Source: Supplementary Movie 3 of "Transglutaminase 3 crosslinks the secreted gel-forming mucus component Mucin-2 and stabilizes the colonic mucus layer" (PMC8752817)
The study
The authors ask whether transglutaminases, enzymes that can cross-link proteins, play a role in the mucus covering the mouse colon. They compare wild-type mice with mice lacking transglutaminase 2 or 3 (TGM2, TGM3), using mucus biochemistry, living tissue explants and a colitis model.

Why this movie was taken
It is the Tgm3-/- half of an ex vivo mucus integrity test; a separate movie shows wild type. A colon explant with its muscle layer removed is mounted in a perfusion chamber at 37 °C. Fluorescent 1 µm beads (red) are placed on top of the mucus, and pronase, a protease mixture, is added to the apical buffer. Green is the tissue surface, stained with Syto 9. The mucus itself is not coloured; the beads mark its surface at the start. Confocal z-stacks are shown as computed 3D isosurfaces in a single panel. The printed clock runs from 0:00 to 60:04 (min:s). The methods say one stack every 5 min for 1 h, but the file has 21 frames, so the exact frame interval is unsure. Scale bar 50 µm.

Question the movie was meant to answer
In tissue without TGM3, where are the beads relative to the tissue surface over an hour with protease, and does this change?

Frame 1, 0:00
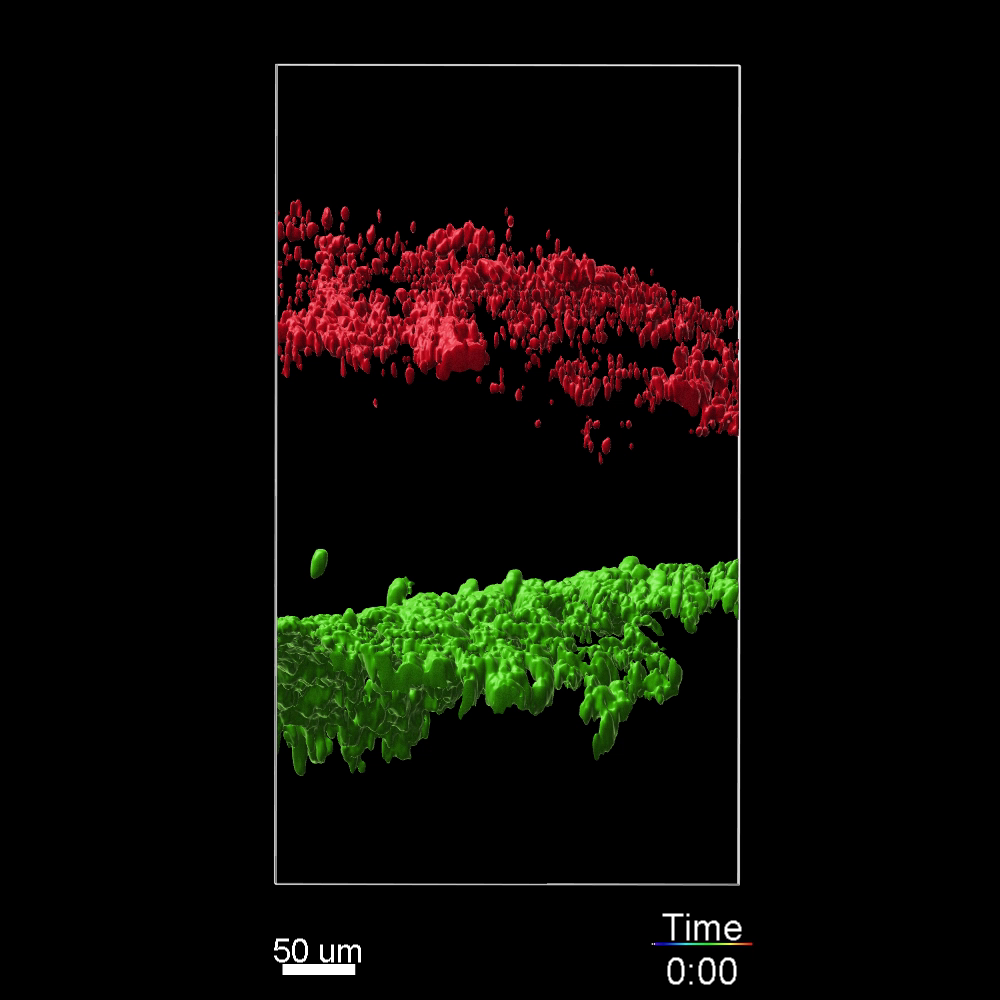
The colon epithelium is holding a thick, unstained mucus layer above itself, and the beads still rest on top of it. Goblet cells build this layer by secreting MUC2, a huge glycoprotein that assembles into a network through disulfide bonds. In healthy mouse colon, the inner part stays attached to the epithelium, excludes particles of bacterial size and is continually renewed from below. Its dense glycans shield much of MUC2 from proteases, but less glycosylated regions can be cut. Transglutaminases could reinforce the network by linking glutamine to lysine side chains, bonds that proteases generally do not break. This tissue lacks TGM3, so pronase tests whether its mucus gives way without that enzyme; a wild-type explant is needed for comparison.

At the start, the gel appears to be a working barrier: the 1 µm beads form an uneven sheet separated from the Syto 9-stained tissue by a nearly bead-free gap, roughly 100–170 µm across in this tilted view, narrowing toward one side. A few beads lie below the main sheet, perhaps in looser mucus or surface dips. Loss of TGM3 therefore has not prevented a thick layer from forming. If protease opens or dissolves the network, the beads should sink toward the epithelium or drift away.

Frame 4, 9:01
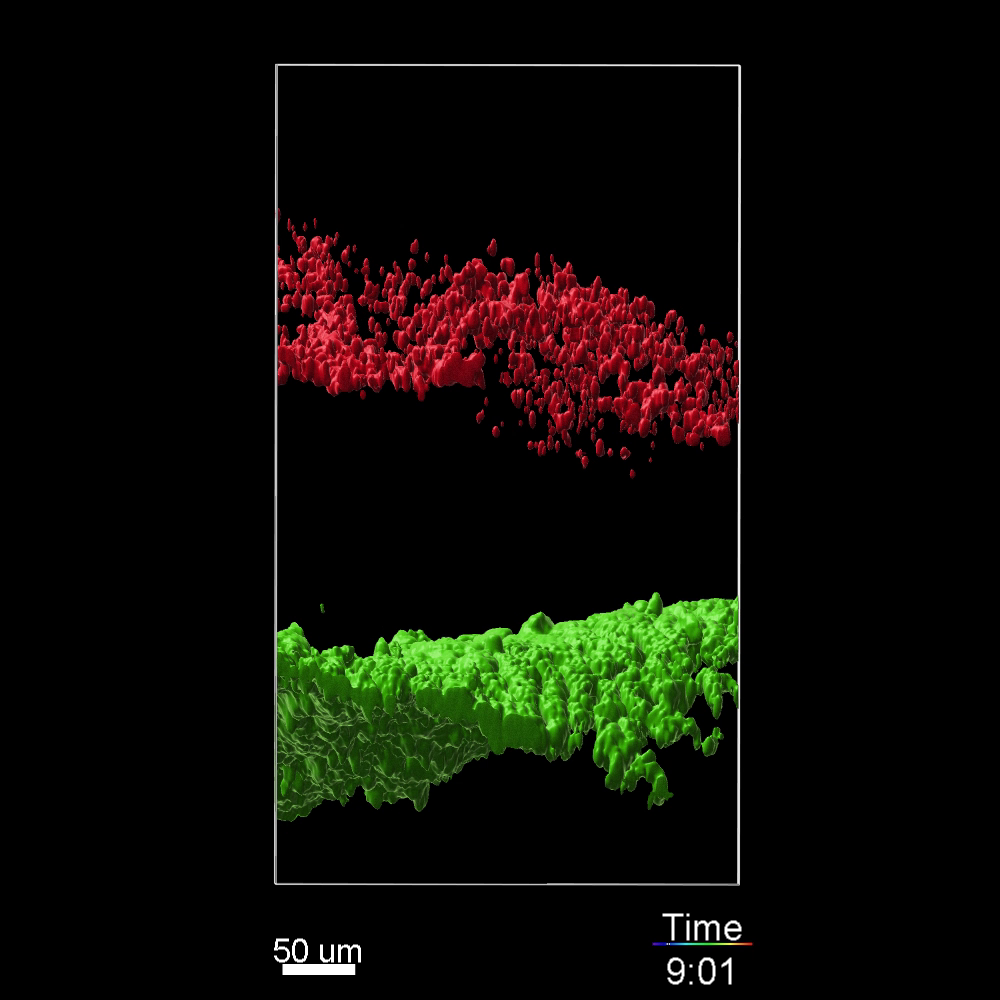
The mucus in this Tgm3-/- explant is still keeping the beads off the epithelium after nine minutes in pronase. Both layers sink, but not equally: the beads drop roughly 10–25 µm and the Syto 9-stained tissue about 20–33 µm. The gap therefore holds over the thickest part and widens by about 15–25 µm over much of the rest. Beads falling through dissolved gel would narrow it instead. The explant is probably settling or relaxing on its mount, and the bead sheet lags behind, perhaps because the gel stretches or swells; MUC2 normally expands after secretion (PMC3656315). The paper's wild-type explant also recedes from its beads in the first ten minutes, so this early widening is not peculiar to tissue without TGM3.

Over the thinner mucus, beads that began as an upper band and lower clumps become more evenly scattered, but the lowest ones come no nearer the tissue. Protease may be loosening the outermost gel there, though settling or flow could also redistribute them. Pronase has probably not yet cut enough MUC2 to open the deeper network. More tissue surface becomes visible, mostly in the first three minutes, probably from dye uptake or changed surface detection rather than growth.

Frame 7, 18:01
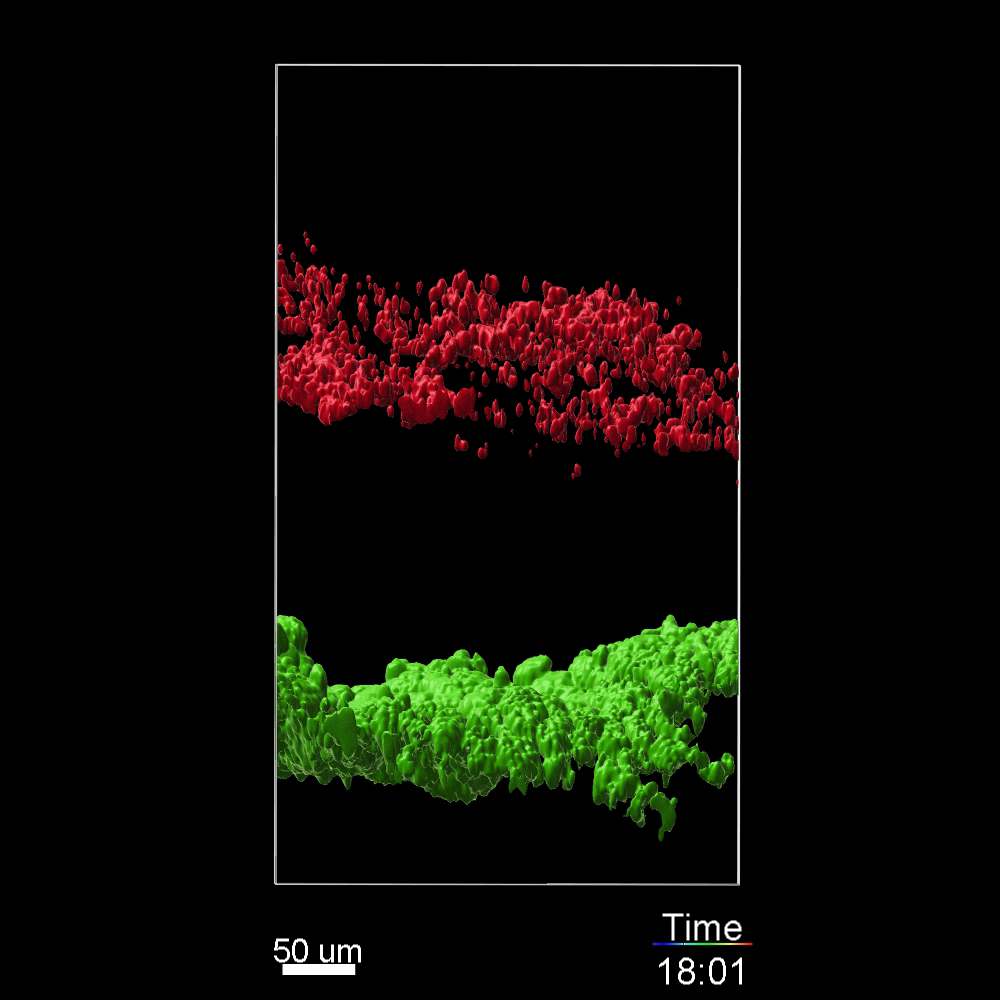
The mucus over this Tgm3-/- epithelium still holds the beads away from the cells at 18 minutes, so pronase has not visibly opened the deeper MUC2 network. Over the thicker mucus, beads and tissue keep sinking together by roughly 15–20 µm, which again suits the explant moving. Over the thinner mucus the beads nearly stop, dropping only about 2–8 µm, while the Syto 9-stained surface recedes another 15–30 µm. The gap there widens clearly, so shared settling is not the whole explanation; bending of the mucosa or stretching and swelling of the attached gel could add to it. Neither suggests loss of gel.

Over the thinner mucus, the beads gather again into upper and lower bands, with fewer strays beneath them. This weakens my earlier suggestion that protease was progressively loosening the outer gel there.

The tissue itself changes shape: over the thicker mucus, a shoulder rises at the edge of the field from about 15 minutes, narrowing the gap locally without beads penetrating, while rounded mounds emerge nearby. The mucosa is probably bending or shifting through the imaged volume; cell swelling or shedding is possible, but this surface rendering cannot show it.

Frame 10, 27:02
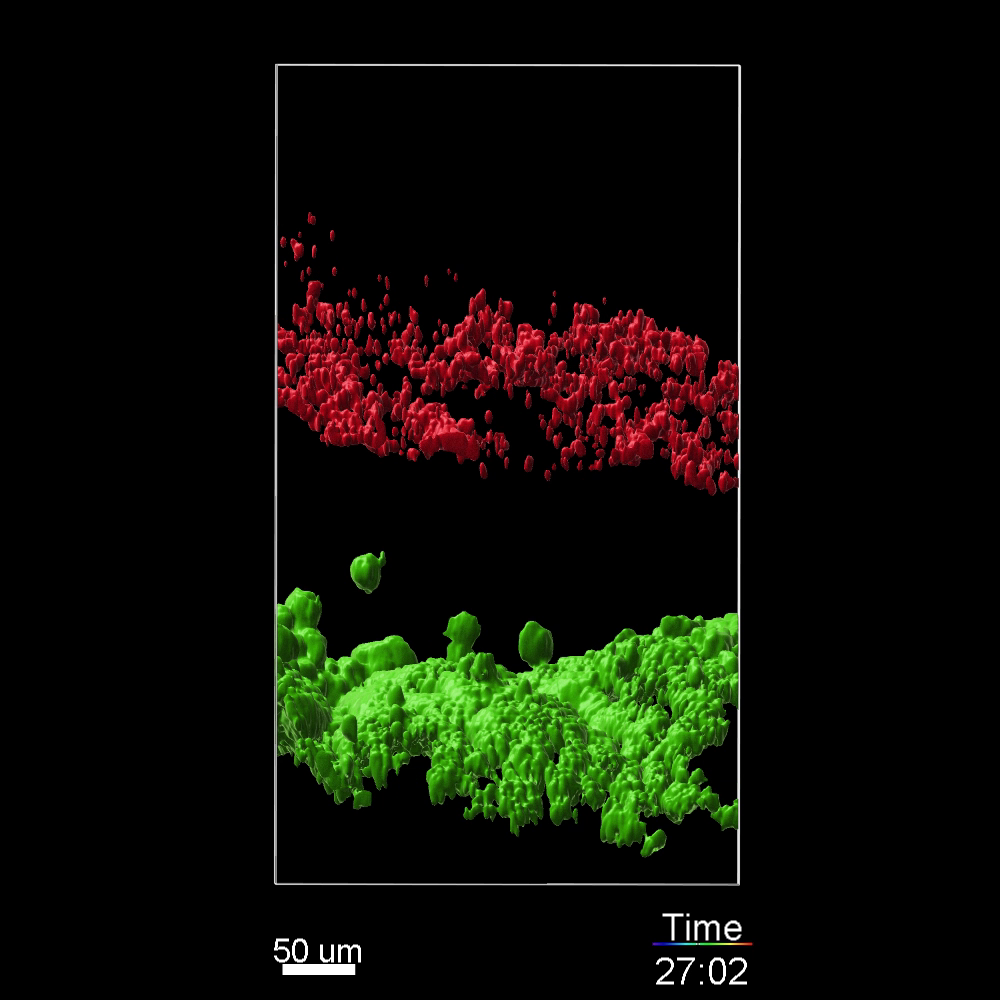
The gap over this Tgm3-/- epithelium is now starting to close, and two movements share the closing. The bead sheet descends steadily, by only about 10–20 µm in most places, while the upper edge of the Syto 9-stained tissue holds level or rises. The largest narrowing, from roughly 175 to 120 µm, lies over the thicker mucus and comes mostly from the shoulder there rising about 40 µm. Elsewhere, beads approaching a nearly level surface give the first hint that the mucus may be losing height under pronase. Over the thinner mucus, though, the gap is only back to about its starting width, so tilting or bending could still explain much of this. The beads descend as a sheet, with no stream reaching the cells. If gel is being lost, compaction or erosion from above fits better than large pores opening through it.

Rounded bodies, about 20–30 µm across, now protrude from the epithelium, and one stained body lies free in the gap. These make shedding of cells or cell clumps possible. The free body enlarges in place rather than lifting off, and a smaller stained body already lay nearby in the gap at 0:00. Gradual dye uptake by material held in the mucus is therefore at least as likely. Wild-type mucus also contains such bodies from the outset, so they need not mean protease damage.

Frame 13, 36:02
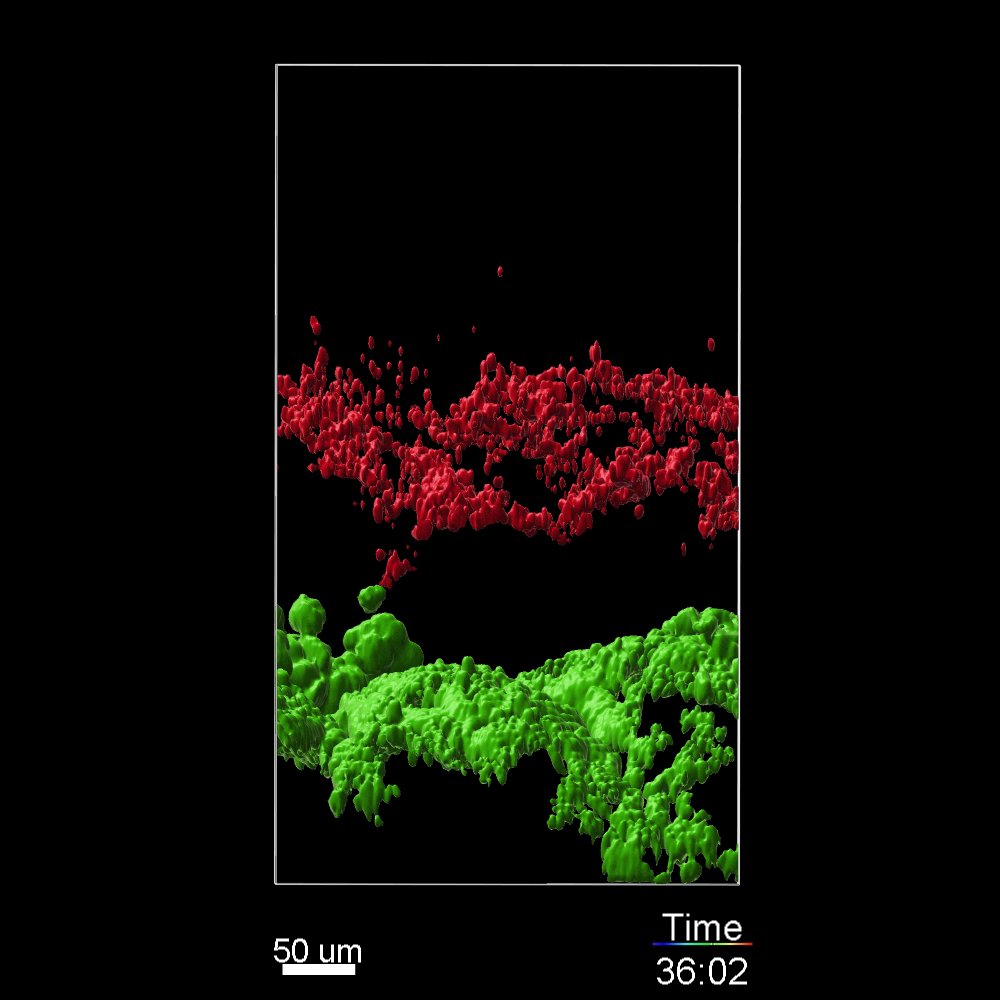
The mucus over this Tgm3-/- epithelium is now clearly losing height. The bead sheet drops about 30–55 µm, faster in the last three minutes through the middle of the field, while the upper edge of the Syto 9-stained tissue stays nearly level. The clear gap shrinks by roughly a third in the middle of the field, to about 60 µm at its narrowest under the sheet, so shared sinking of the explant cannot explain this.

The free stained body also descends, about 15–20 µm, as a large mound beneath it rises. If it is embedded in the gel, the deeper mucus is compacting too, so erosion from above is not the whole story. Pronase has probably cut enough exposed MUC2 to weaken the network.

A bead cluster now lies ahead of the sheet, against this body, after a lone bead appeared below the sheet at 33 minutes. This suggests local penetration, though no beads visibly reach the epithelium. Two protruding bodies disappear without visibly lifting off, leaving shedding unproven. In the paper's wild-type movie the beads still hold their height at 35 minutes. This collapse therefore goes with loss of TGM3 in the pair shown, although one explant of each genotype cannot prove the cause.

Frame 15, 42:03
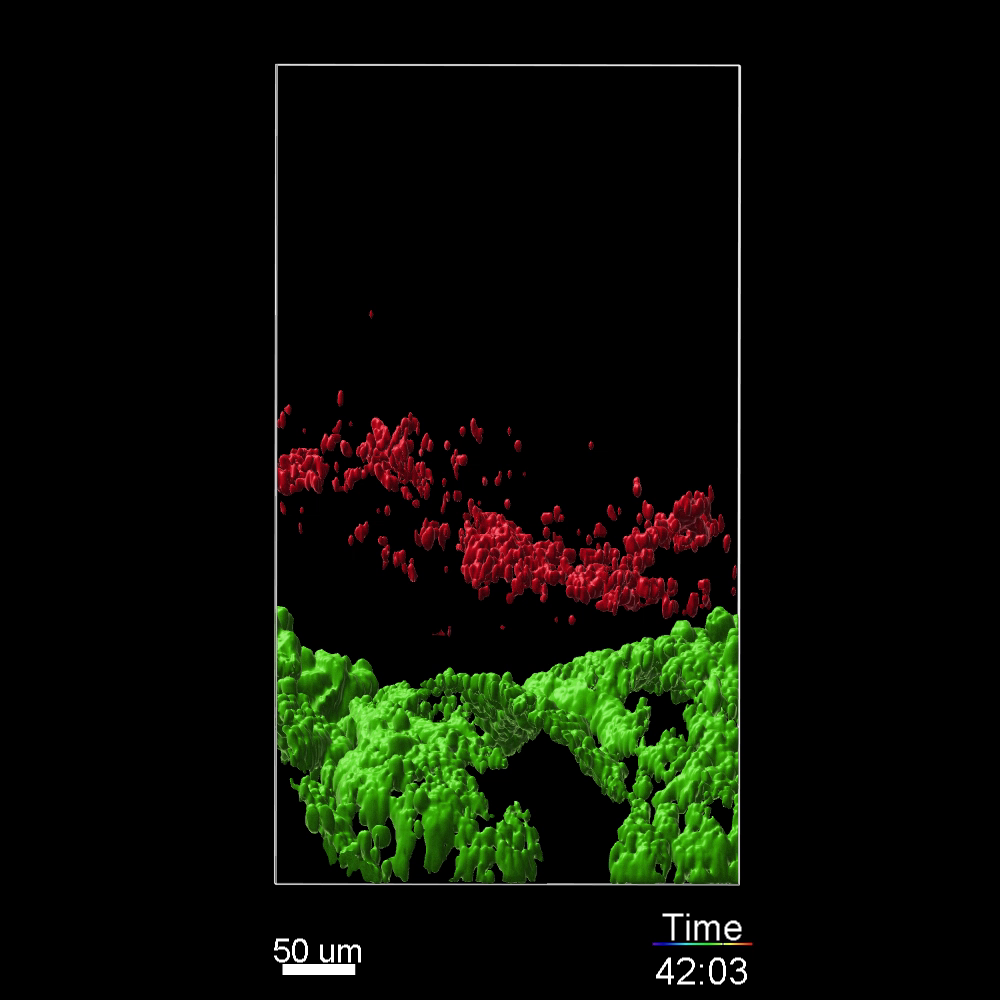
The mucus over this Tgm3-/- epithelium is now failing faster. The lower edge of the bead sheet drops another 45–70 µm over the middle and the originally thinner mucus, and about 30 µm at the far edge of the thicker side. The upper edge of the Syto 9-stained tissue stays almost level away from the mounds. The gap falls to about 10 µm or less over the high tissue where the mucus was thinnest from the start, though roughly 50–60 µm remains mid-field; contact is not resolved in this tilted view.

The sheet also breaks into separate patches, loses much of its upper part, and slides sideways by about 45 µm over tissue that stays in place. Roughly half of the visible bead signal, which had held steady until 36 minutes, has gone. The gel is therefore probably losing cohesion and its grip on the epithelium, as expected once enough exposed MUC2 is cut, with weakened pieces shearing or washing away. A few stray beads lie ahead of the sheet, but most still descend as clumps, so collapse outweighs bead-by-bead penetration.

The free stained body is gone by 39 minutes, and the mound and a neighbouring body by 42. Release of cells or debris as mucus loosens is plausible, but no lift-off is seen.

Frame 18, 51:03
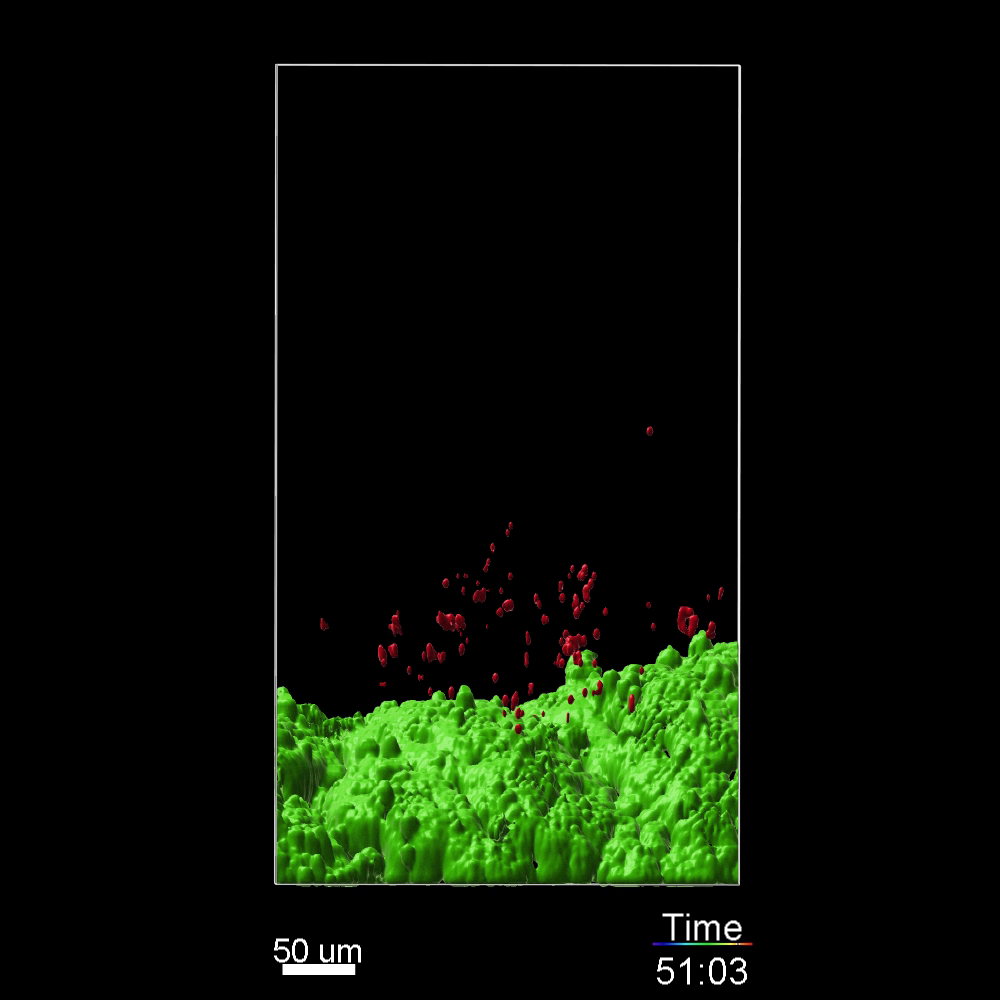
The mucus over this Tgm3-/- epithelium has now stopped working as a barrier. At 45 minutes a dense bead band, slid still further sideways, lies just above the high tissue where the mucus was thinnest. Beside it a cluster rests on the tissue, the first convincing arrival at the epithelial surface. By 48 minutes the band has broken into clumps, some lying higher than it did, so loosened gel is probably floating or flowing away rather than only collapsing. By 51 minutes only scattered beads remain, about a tenth of the starting bead signal, mostly from the tissue surface to about 100–120 µm above it. Most have left the volume rather than settled, consistent with extensive MUC2 cleavage. The tissue shoulder on the opposite side, over the once-thick mucus, sinks about 30 µm, so tissue rising to meet the beads does not explain the lost separation.

A rounded, Syto 9-stained body on a thin neck appears at 45 minutes with beads against it; it or another stands elsewhere at 48, then none remains. This suits shedding, though detachment is unseen. The stained surface also fills in, probably through better dye access, detection or tissue shifting in the volume, not growth.

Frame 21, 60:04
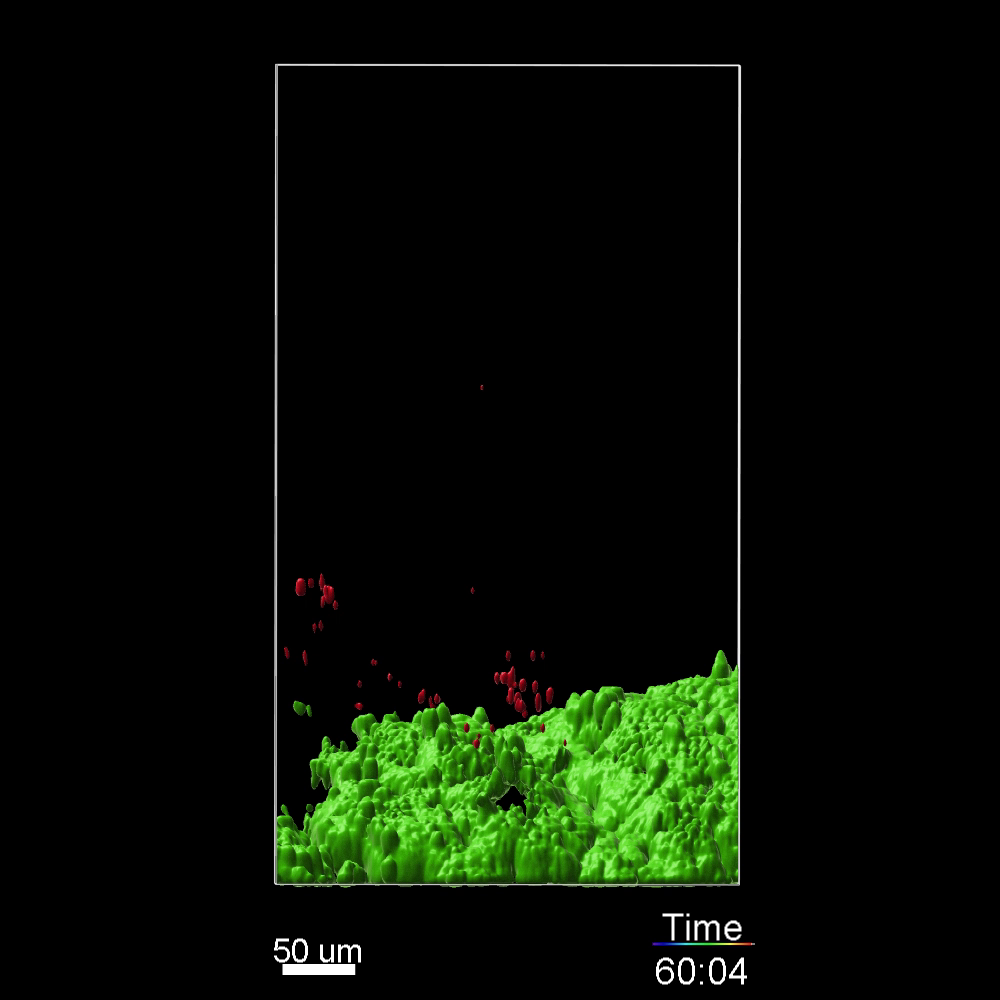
The mucus over this Tgm3-/- epithelium no longer holds the beads in any stable layer, so they now behave like loose particles. A clump about 40 µm long and several smaller ones stand above the tissue at 54 minutes, almost all are gone at 57, and new groups appear at 60. One lies within about 40 µm of the epithelium, with a few beads apparently on it, and another floats higher. Such turnover suggests flow carrying beads and perhaps shreds of cut MUC2 gel through the volume, so the bead loss I noted at 51 minutes was not a one-way clearance. Any residual mucus is unseen.

The epithelium keeps its overall form. At 60 minutes its surface is cut back at one edge, beside a separate stained fragment, and a gap about 25 µm wide appears mid-field. Prolonged protease exposure could loosen exposed cells, but larger gaps in the rendered surface opened between about 30 and 45 minutes and had filled by 51. One final frame is therefore weak evidence of epithelial damage.

Over the hour, bead separation was abolished here, whereas the paper's wild-type explant kept its beads well clear of the tissue in the same assay. This fits TGM3 making the mucus more resistant to protease, within the limits of one movie per genotype.

